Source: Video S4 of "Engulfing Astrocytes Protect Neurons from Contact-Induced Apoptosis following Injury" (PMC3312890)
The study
The authors use a scratch-injury model in culture. Neural stem cells from embryonic day 14 C57/BL6 mouse cortex are differentiated on coated glass for 8 to 11 days into a mixed culture of neurons, astrocytes and oligodendrocytes, then cut repeatedly with a scalpel. They ask how the different cells behave around dead cells and debris.

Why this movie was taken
It is a close-up time-lapse of one astrocyte and its surroundings in an injured culture. It is a single panel in transmitted light (phase-contrast appearance); no fluorescent marker is described. Yellow A marks the astrocyte, a red arrowhead marks cell debris, and a green star marks a neuron; labels may appear only in some frames. In the authors' films, astrocytes are flat and attached, with a 'fried egg' look, and neurons have round cell bodies and distinct axons. The methods give 5 min between images for analysed time-lapse films; no clock is printed, and the start time after injury is not stated for this file. Scale bar 20 µm.

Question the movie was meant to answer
How do the marked astrocyte, debris and neuron behave over time, and what happens, if anything, when cells meet dead material?

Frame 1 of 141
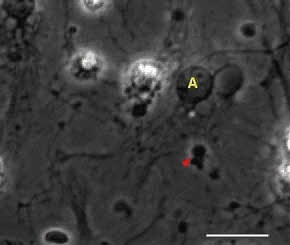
This is a culture of neural stem cell-derived neurons, astrocytes and oligodendrocytes that has been cut with a scalpel, leaving dead cells and debris among the survivors. Astrocytes normally spread as thin, adherent sheets that support neurons and buffer ions and transmitter. They can also clear corpses: in other work, they use receptors such as MEGF10 and MERTK, which recognise "eat-me" signals such as phosphatidylserine, and actin then wraps the membrane around the target. The movie asks whether this astrocyte actively collects dead material, and how a neuron behaves in the same setting.

At this moment the marked astrocyte lies flat, its thin cytoplasm giving so little phase contrast that its borders are hard to trace. The label sits on a smooth disc about 12 µm across, probably its nucleus, the "yolk" of the fried egg; the similar disc beside it could be a second nucleus, a large vacuole or a swollen cell remnant. The marked debris is a compact, phase-dense clump several micrometres from that disc, possibly already over the astrocyte's thin skirt. Nearby, tall, refractile bodies with dark granules look like rounded, probably dying or dead cells. Thin processes cross the field, but no neuron is marked yet. One frame cannot show whether any of this material is attached or engulfed.

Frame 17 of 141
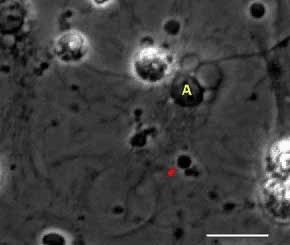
Dead material is being pulled away from the tall refractile body beside the astrocyte. The dark clump and its granules stayed at that body's edge until about frame 9. They then separated, and the gap between clump and body grew from about 10 to 24 µm (roughly 40 min if frames are 5 min apart), leaving the body rounder and cleaner-edged. The granules were therefore at least partly detachable debris, not all part of that cell. The astrocyte's granular cytoplasm extends into this region, so its membrane or actin flow is probably carrying the clump, although the body itself also shifted the other way and cell borders remain unclear.

The clump is now nearer the marked debris, which has rearranged and moved a few micrometres but is no closer to the astrocyte's labelled disc. Gathering is plausible; engulfment is not shown. Smaller clear discs now cluster around the labelled one, favouring a vacuole over a second nucleus for its neighbour. The labelled disc itself is darker and carries dark inner spots in frames 7 and 13 to 17, as nucleoli would look, so it is probably the nucleus.

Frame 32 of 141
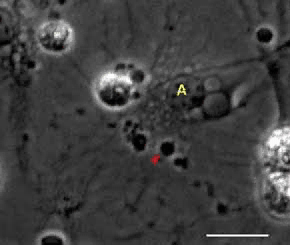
The astrocyte appears to be gathering scattered dead material along one edge of its granular cytoplasm. The two debris clumps close from about 16 to 9 µm apart, and a loose dark sphere docks against the refractile body by about frame 22. Contractile actomyosin beneath attached membrane could draw such separate items together; drifting or neighbouring cells could contribute. The marked debris approached the labelled disc until about frame 25, from roughly 23 to 13 µm, but was about 19 µm away again by frame 32, so transport is not steadily inward. The refractile body has also come back toward the clump, so the earlier separation was not one-way clearance.

In frames 31 and 32 the labelled disc's rim fades into granular cytoplasm, while the dark spots inside it and the neighbouring vacuole-like discs persist. A nucleus that flattens as the cell's centre spreads, or leaves the focal plane, would look like this; its spots, clear since frame 19, are probably nucleoli. The debris remains compact and distinct; uptake is not shown.

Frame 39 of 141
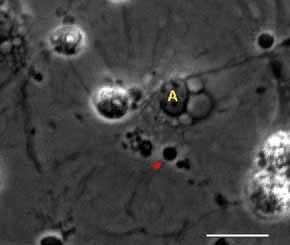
The astrocyte draws its thick central cytoplasm together while dead material packs more tightly beside it. The larger vacuole-like disc moves about 5 µm toward the refractile body, the granular zone narrows, and fine striations fan outward from the centre. These are probably actin bundles or membrane folds under tension, so actomyosin contraction is a reasonable guess. The nucleus regains a sharp, oval outline within one or two frames and keeps it, with dark, nucleolus-like spots inside, so its fading was brief.

An outlying granule joins the loose clump. The gap between that clump and the marked debris first widens from about 9 to 13 µm by frame 36, then closes to about 8 µm by frame 39, with most of the closing in a single step after frame 36. Gathering therefore proceeds by stretch and catch-up rather than smooth transport, as pieces on separate, tensed attachments would. The marked debris remains about 18 µm from the nucleus, compact and unchanged, so material is being compacted locally without net transport inward, and uptake is still not shown.

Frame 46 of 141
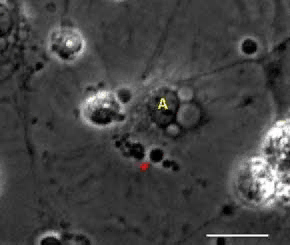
The astrocyte's centre pulls back and forth while the dead material beside it is drawn into a tighter row. The presumed nucleus and its attached vacuole-like discs move together, about 5 µm away from the refractile body by frames 41 to 43, then back by frame 46. This shared motion suggests the discs lie within the astrocyte, coupled to its nucleus by the cytoskeleton, and that the earlier drawing-together was one phase of a fluctuation rather than steady contraction. Competing actomyosin and microtubule forces could produce it.

The gap between loose clump and marked debris reopens to about 10 µm by frame 45, then shuts to about 6.5 µm in a single frame, leaving the pieces nearly in line along the granular cytoplasm. A jump after slow widening fits tension in membrane attached to the pieces, though a passive shift is possible. The marked debris ends about 16 µm from the labelled disc, mainly because the nucleus returned, and remains a separate dark sphere; uptake is still not shown.

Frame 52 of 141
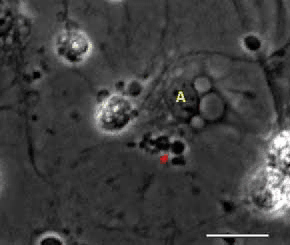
The astrocyte is shifting its centre across its own spread sheet, and the dead material travels with it. The nucleus and its vacuole-like discs jump about 7 µm away from the refractile body at first, then creep further. The debris follows more slowly, so the distance between them widens and later closes. This lagged following, while a thin process on the far side of the refractile body barely moves, favours an elastic link through the astrocyte's cortex or membrane over drift of the whole field.

By frames 50 and 51 a taut fold runs from the discs to the large refractile mass opposite, and a process or cell edge bows around the nucleus. The fold is gone by frame 52 and the discs recoil a few micrometres, probably because tension was released.

The loose clump now touches the marked debris, and the small granules on its other side have tucked against it. The marked debris stays about 15 µm from the nucleus and sharply outlined, so it is gathered but not visibly engulfed.

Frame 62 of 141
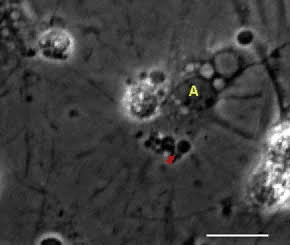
The astrocyte first brings its centre back to the refractile body, then tows the body along with it. Between frames 52 and 56 the gap from nucleus to body falls from about 22 to 15 µm, mainly because the nucleus moves toward it. From about frame 55 to 59 (some 20 min at 5 min per frame) the body then travels roughly 10 µm, following a nucleus that moves off in the same direction, so their spacing stays near 16 to 18 µm. It carries its attached dark spheres, while the other refractile cell farther off later drifts the opposite way, so drift of the whole field cannot explain it. Actomyosin pulling through membrane attached to the body is a likely mechanism, though movement by the body itself remains possible. The body's halo now fades where it meets the granular cytoplasm, which suggests close contact but does not prove uptake.

The vacuole-like discs swing around the nucleus while staying attached, and the bowed edge beyond them becomes a straight strand to the neighbouring process. Folds then fan from the nucleus, probably showing tension against fixed adhesions.

The marked debris shifts only 3 to 4 µm with this move and a little later, ending about 18 µm from the nucleus, still sharply outlined. It follows the body weakly, so my single elastic link was too simple: different pieces are probably coupled locally.

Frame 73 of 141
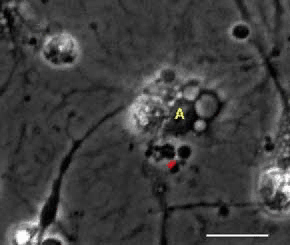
The astrocyte's centre lets go on its far side and packs against the dead material. Between frames 64 and 66 the strand to the neighbouring process and the fan of folds disappear, and by frame 67 the vacuole-like discs have swung round the nucleus. This order fits release of tension as adhesions fail, with cortical contraction then compacting the cytoplasm. Nucleus and refractile body later shift together, mostly between frames 71 and 73. The body's outline and halo soften against the granular cytoplasm, so wrapping is plausible, though flattening of the body could look the same.

The marked debris moves little. The nucleus comes to it, closing from about 18 to 12 µm, but the sphere remains distinct and uptake is not shown.

Meanwhile a spindle-shaped cell, probably a neuron though not yet marked, sends in a process with a branched, growth-cone-like tip. Clear by frame 69, it advances more than 10 µm to the refractile body's edge by frame 73. Whether it responds to dead material or simply explores the astrocyte surface is open.

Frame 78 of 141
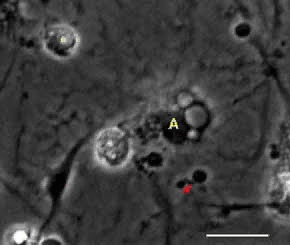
The astrocyte separates from the refractile body but keeps much of the dark granular material. From frame 74 to 76 the body slides around the nucleus and rounds up, regaining a sharp halo, and the distance between them grows from about 11 to 20 µm. This weakens my suggestion of wrapping: the body had probably flattened against or over the astrocyte. Dark granules stay beside the nucleus, either astrocyte vesicles uncovered by the body's departure or debris stripped from it; phase contrast cannot show whether they are internal.

The gathered row also splits. The loose clump goes with the body, while the marked debris ends about 17 µm from the nucleus, distinct and not engulfed. Separate attachments would explain this.

The spindle-shaped cell moves its soma about 8 µm toward the body, fastest after frame 76, as its leading process shortens and thickens. This resembles the soma translocation of migrating neurons, in which the soma follows an anchored process. Nearby, a thin process withdraws about 10 µm from its junction with another.

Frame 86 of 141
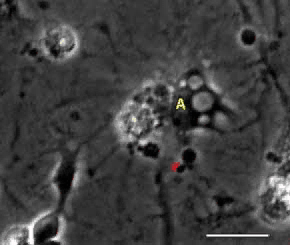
The astrocyte recaptures the refractile body, so the separation I described was a stretch, not a release. Until frame 81 body and nucleus move apart, to about 24 µm, while the dark granules beside the nucleus string out into a chain between them. The gap then shortens by roughly 6 µm in one step, and by frame 86 the two are about 15 µm apart with the granules packed against the body. Fast shortening along that chain suggests a tensed membrane tether, probably pulled by actomyosin.

The body again loses its sharp halo and gains a ruffled, granule-studded border. Astrocyte membrane climbing over it would look like this, but so would flattening, which reversed last time. The far side becomes pointed toward the neighbouring process, probably under renewed tension. The marked debris comes within about 14 µm, still distinct.

The spindle-shaped cell's soma advances about 4 µm while its thick leading process is replaced by a blunt end with thin branches, perhaps renewed exploration after anchorage was lost.

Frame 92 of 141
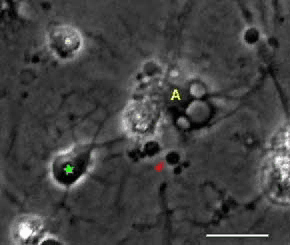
The neuron collapses, then reaches out again and pulls its soma forward. The star supports the earlier guess that the spindle-shaped cell is a neuron, if it is the same cell across the jump from frame 86 to 87. Its dark soma keeps about the same area (just over 40 µm²) and a granule at its front stays in place, which favours one cell rounding up and springing back about 8 µm. However, a strongly haloed cell just behind it in frame 86 is gone in frame 87, so the marked neuron could instead be that cell. A spring back would fit lost front adhesion. The neuron's tip then lengthens toward the refractile body and the soma advances about 10 µm by frame 91. By frame 92 the process forks, one branch reaching beside the loose clump. It contacts the dead material without visibly moving it, probably using this region as a foothold.

The astrocyte stays close to the refractile body, about 13 to 14 µm from nucleus to body, while its vacuole-like discs swing around the nucleus and strands tighten toward the neighbouring process. Dark granules shift along the body's border rather than disappearing. From frame 88 the marked debris and loose clump close from about 12 to 7 µm, consistent with renewed local pulling. The marked debris ends farther from the nucleus, about 20 µm, still distinct, so gathering continues without visible uptake.

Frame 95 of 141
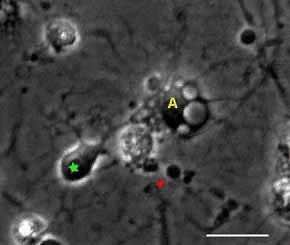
The astrocyte's central contents shift together toward the debris row, and the refractile body goes furthest. It travels about 9 µm, more than half of that between frames 92 and 93, while the loose clump and marked debris move about 5 µm the same way and the nucleus about 3 µm before stopping. Spheres and cells farther off barely move or go another way, so a local pull through shared membrane or cortex is likely, with the body loosely held.

The body rounds up again, and its distance from the nucleus grows from about 13 to 17 µm, leaving a trail of granules between them. As before, this argues against stable engulfment. The body now presses against the loose clump, so dead material is packing together. The marked debris stays distinct, about 22 µm from the nucleus.

The neuron's long branches are replaced by a short, thick leading process, while its soma advances only about 2 µm. It may have tugged the body, but that would not explain the debris moving too.

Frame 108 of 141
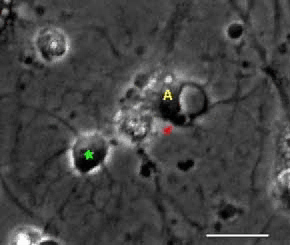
The astrocyte now appears to capture the marked debris. Between frames 98 and 101 (15 min at 5 min per frame) the dark sphere travels about 19 µm, and its distance from the nuclear label falls from about 24 to 10 µm. The first step, about 10 µm, also carries the nucleus and refractile body the same way while the loose clump stays, so recoil of the astrocyte's tensed centre probably starts the move; the sphere then closes on the nucleus by itself.

In frame 100 it touches a small vacuole-like disc, and from frame 101 it sits in a bright crescent where that disc was. The crescent could be a phagocytic cup, or the disc deformed or overlapped by the sphere. By frames 106 to 108 the dark perinuclear zone abuts the sphere, which remains just visible in the crescent. This is the strongest sign of uptake so far, though phase contrast cannot rule out debris lying over or under the cell. Actin-driven wrapping after retraction of a membrane attachment is a reasonable guess.

Neighbouring irregular fragments and the loose clump stay behind, so capture is selective or depends on local attachment. The refractile body returns to about 14 µm from the nucleus, again blurred and granular. Two vacuole-like discs become one larger disc between frames 97 and 99, probably by fusion.

The neuron advances about 6 µm, then shortens its leading process and rounds beside the body, without visibly taking up debris.

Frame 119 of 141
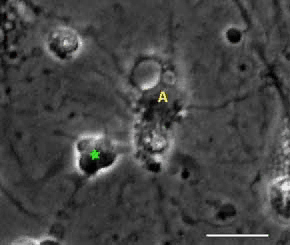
The astrocyte holds the marked debris beside its large vacuole-like disc, probably in a small compartment, until the sphere can no longer be followed. In frames 113 to 116 a dark core sits inside a pale ring about 4 to 5 µm across, as an enclosed particle would. A small clear disc already lay here before the sphere arrived, so a sphere pressing on or overlapping it could look the same. At frame 117 the astrocyte's centre rearranges: the ring persists, its core is pale from frame 118, and no compact sphere remains. With the loss of the debris marker, this is consistent with uptake, but the sphere could also have moved into the dark perinuclear zone. Digestion is an unlikely explanation for so quick a change, since in other work astrocytes take almost two weeks to degrade ingested dead cells (PMC4865996). Scattered dark granules surround the nucleus by frame 119; they could be debris or the astrocyte's own vesicles.

The large disc swings around the nucleus, mostly after frame 115, and the refractile body moves about 9 µm. The gap between body and loose clump falls from roughly 14 to 8 µm, leaving the clump at the body's rim. One halo now borders body and granular cytoplasm, so astrocyte, body and clump form one row, probably through shared membrane tension; enclosure of the body remains unproven.

The neuron stretches toward the body, rounds with a thick trailing process by frame 117, then reaches out again, advancing only about 2 µm without visible uptake.

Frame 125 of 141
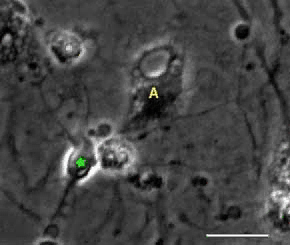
The astrocyte loses the refractile body but keeps its dark granules, which helps separate what it holds from what merely sat against it. The body slides about 14 µm away, fastest before frame 122, and its distance from the nucleus grows from about 15 to 24 µm. It regains its own halo, so the single halo in my last note did not mean enclosure. Meanwhile the scattered granules condense into a dense zone by the nucleus. Inward transport of phagosomes and lysosomes along microtubules would do this, though a thickening, contracting cell body would also look darker. By frames 124 and 125 this zone tapers toward the body, probably as a stretched remnant of the attachment.

The neuron may have done the pulling. It retreats about 4 to 5 µm, then stays nearly fixed on its trailing process while its leading process, stretched to the body at frame 120, shortens and the body arrives alongside. Simple release by the astrocyte could contribute. The neuron makes close contact without visible uptake, and the loose clump is left behind.

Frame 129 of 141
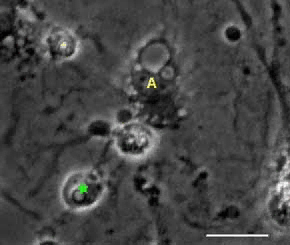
The astrocyte draws the refractile body back, so the loss I described was again a stretch. The tapered granular tail still points at the body in frame 126. It has shortened by frame 127, as the body jumps about 5 µm toward the astrocyte's granules, fitting recoil of a tensed tether, probably with actomyosin pulling. The body ends about 19 µm from the nucleus, down from 24, with granules at its rim, but stays round and haloed, so it is recaptured rather than engulfed. Its small dark spheres travel with it, while the loose clump does not.

The neuron meanwhile loses its hold. Its soma spreads into a wedge in frame 127, its trailing process is gone by frame 128, and it retreats about 8 µm and rounds up, leaving a thin strand toward the body. A dark swelling with a long process now touches the body, probably the remodelled front of the neuron's leading process, though it may be another cell's. The neuron thus lets go without visible uptake; its rounding could be migration or stress.

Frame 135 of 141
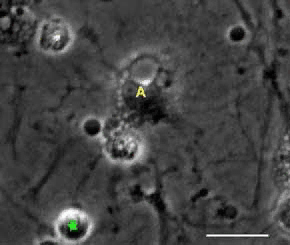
The astrocyte now pulls its perinuclear cytoplasm into a tighter mass against the refractile body. Nucleus and body each shift about 4 µm the same way while staying about 18 to 19 µm apart, and the loose clump hardly moves, so the two remain locally coupled. The large vacuole-like disc presses onto the nucleus, and the dark granules condense, consistent with cortical contraction plus inward vesicle transport. In frame 135 the body's halo fades on the astrocyte's side and the small sphere there blurs among granules without clearly breaking up. Astrocyte membrane may be working on this material, but similar blurring has reversed before.

The neuron retreats about 11 µm, almost all by frame 131, then stays put as a tall, strongly haloed sphere, with its thin strand left toward the body. Lost adhesion explains this most simply, but stress or early death is a real alternative: in the authors' companion film S5, a neuron that adheres to and pulls a dead cell also rounds up, and its description reports apoptosis. Here the cell shows no fragmentation and no uptake.

The swelling I took for the neuron's remodelled front rounds into a sphere as its process fades, so it is more likely debris or a degenerating neurite bulb. Another process thickens at the loose clump from about frame 132.

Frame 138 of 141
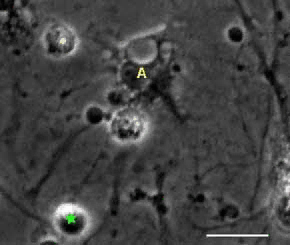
The astrocyte moves its centre away from the gathering site and tows the dead material behind it. The nucleus and large vacuole-like disc shift about 6 µm, while the refractile body follows by about 7 µm, mostly before frame 137, so their spacing stays near 17 to 18 µm. The loose clump and distant cells barely follow, which again favours a local membrane or cortical link. A bright ridge sharpens just ahead of the disc, probably a ruffle or membrane fold on the leading side. Behind, the dark granular zone draws out into a straight strand about 14 µm long. Its far end hardly moves, which suggests a retraction fibre held by a lasting adhesion rather than new outgrowth.

The small sphere on the astrocyte's side of the body stands out sharply again from frame 136. It and the larger dark sphere travel with the body, separate and not engulfed. The neuron stays rounded, shifts only 2 to 3 µm and shows no uptake.

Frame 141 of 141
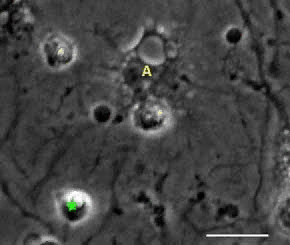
The astrocyte releases its trailing attachment, then pulls the refractile body in close. The straight strand fades by frame 139 and is gone by frame 140, so the lasting adhesion I proposed soon let go or the strand thinned beyond visibility. The body then moves about 6 µm in one step, probably by recoil, ending about 14 µm from the nuclear label, against the granular cytoplasm but still round and haloed.

The larger dark sphere does not follow: its distance from the body grows from about 11 to 16 µm, so that link stretched or broke. The smaller sphere blends into granules between nucleus and body, a possible second uptake, though it faded and returned before. The dense granular zone disperses, and the bright ridge curls around the vacuole-like disc.

The neuron shifts about 4–5 µm, still rounded. Overall, the astrocyte gathers and probably ingests some debris without visibly engulfing the body; the neuron contacts dead material but shows no uptake.

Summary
Astrocytes spread as flat adherent sheets, and in other work they recognise dead material through surface receptors and engulf it with actin. If frames are 5 min apart, this movie spans about 11.7 h. The astrocyte repeatedly pulled, stretched and recaptured loosely attached material, probably through actomyosin acting on membrane links. By frame 52 (about 4.3 h) it had drawn scattered debris into a row. It brought its centre back to the refractile body and towed it about 10 µm by frame 59 (4.8 h), but that body repeatedly separated and returned, still round and haloed at the end.

The marked debris travelled about 19 µm to the nucleus between frames 98 and 101 (8.1–8.3 h). It then sat in a bright crescent that looked like a closed ring by frames 113–116 (9.3–9.6 h), and was no longer visible as a compact sphere from frame 117. Meanwhile a spindle-shaped cell, probably the neuron marked from frame 87, extended a process to the body (frames 69–73). The marked neuron moved forward, touched dead material, then retreated and rounded up by frame 131 (10.8 h).

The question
The movie answers the question partly. The astrocyte gathers dead material (frames 17–52) and probably ingests the marked debris: frames 98–108 show capture, and frames 113–116 show a dark core within a ring. A small clear disc already lay at that spot, and phase contrast cannot exclude debris over or under the cell. The later loss of the sphere is not evidence of digestion, since astrocytes take almost two weeks to degrade ingested dead cells in other work (PMC4865996). Clearance is incomplete, because the refractile body is never visibly engulfed and the loose clump is left behind by frame 125. Back-and-forth gathering also occurs in the authors' companion film S1, where an astrocyte brings the farthest of three corpses from about 40 to 23 µm away.

The neuron contacts dead material (frames 92 and 120–125) and may tug the body, but shows no uptake before losing hold (frames 127–131). Its rounding follows that contact; in companion film S5 a neuron that pulls a dead cell also rounds, and its description reports apoptosis. Death is not shown here, as the cell stays whole to the end. One astrocyte and one neuron cannot establish a general difference between cell types.

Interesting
1. The astrocyte carries large clear compartments that move with its nucleus, and two become one by frame 99. They could be macropinosomes, swollen lysosomes or a sign of stress. I am fairly sure they are internal, but unsure of their identity. Dextran uptake, LAMP1 labelling and a viability dye would separate these.

2. The refractile body stretches away and springs back (frames 78–86, 125–127 and 139–141), suggesting elastic tethers. I am moderately confident, since distant cells do not follow, though the body's own movement could contribute. A membrane dye would show tethers, laser cutting should cause recoil, and blebbistatin should slow retrieval if myosin pulls.

3. The astrocyte captures one sphere while nearby clumps remain. Selection could reflect "eat-me" signals, size or merely local attachment; confidence in selectivity is low from one event. Annexin V labelling, with MERTK or MEGF10 blocked, could test recognition; pH-sensitive dye on added debris would show which pieces reach acidic compartments.

4. The neuron rounds up soon after its closest contact with the refractile body. Contact-induced death, lost adhesion and unrelated stress all fit, and confidence is low. A caspase reporter in neurons with and without such contact would separate them.

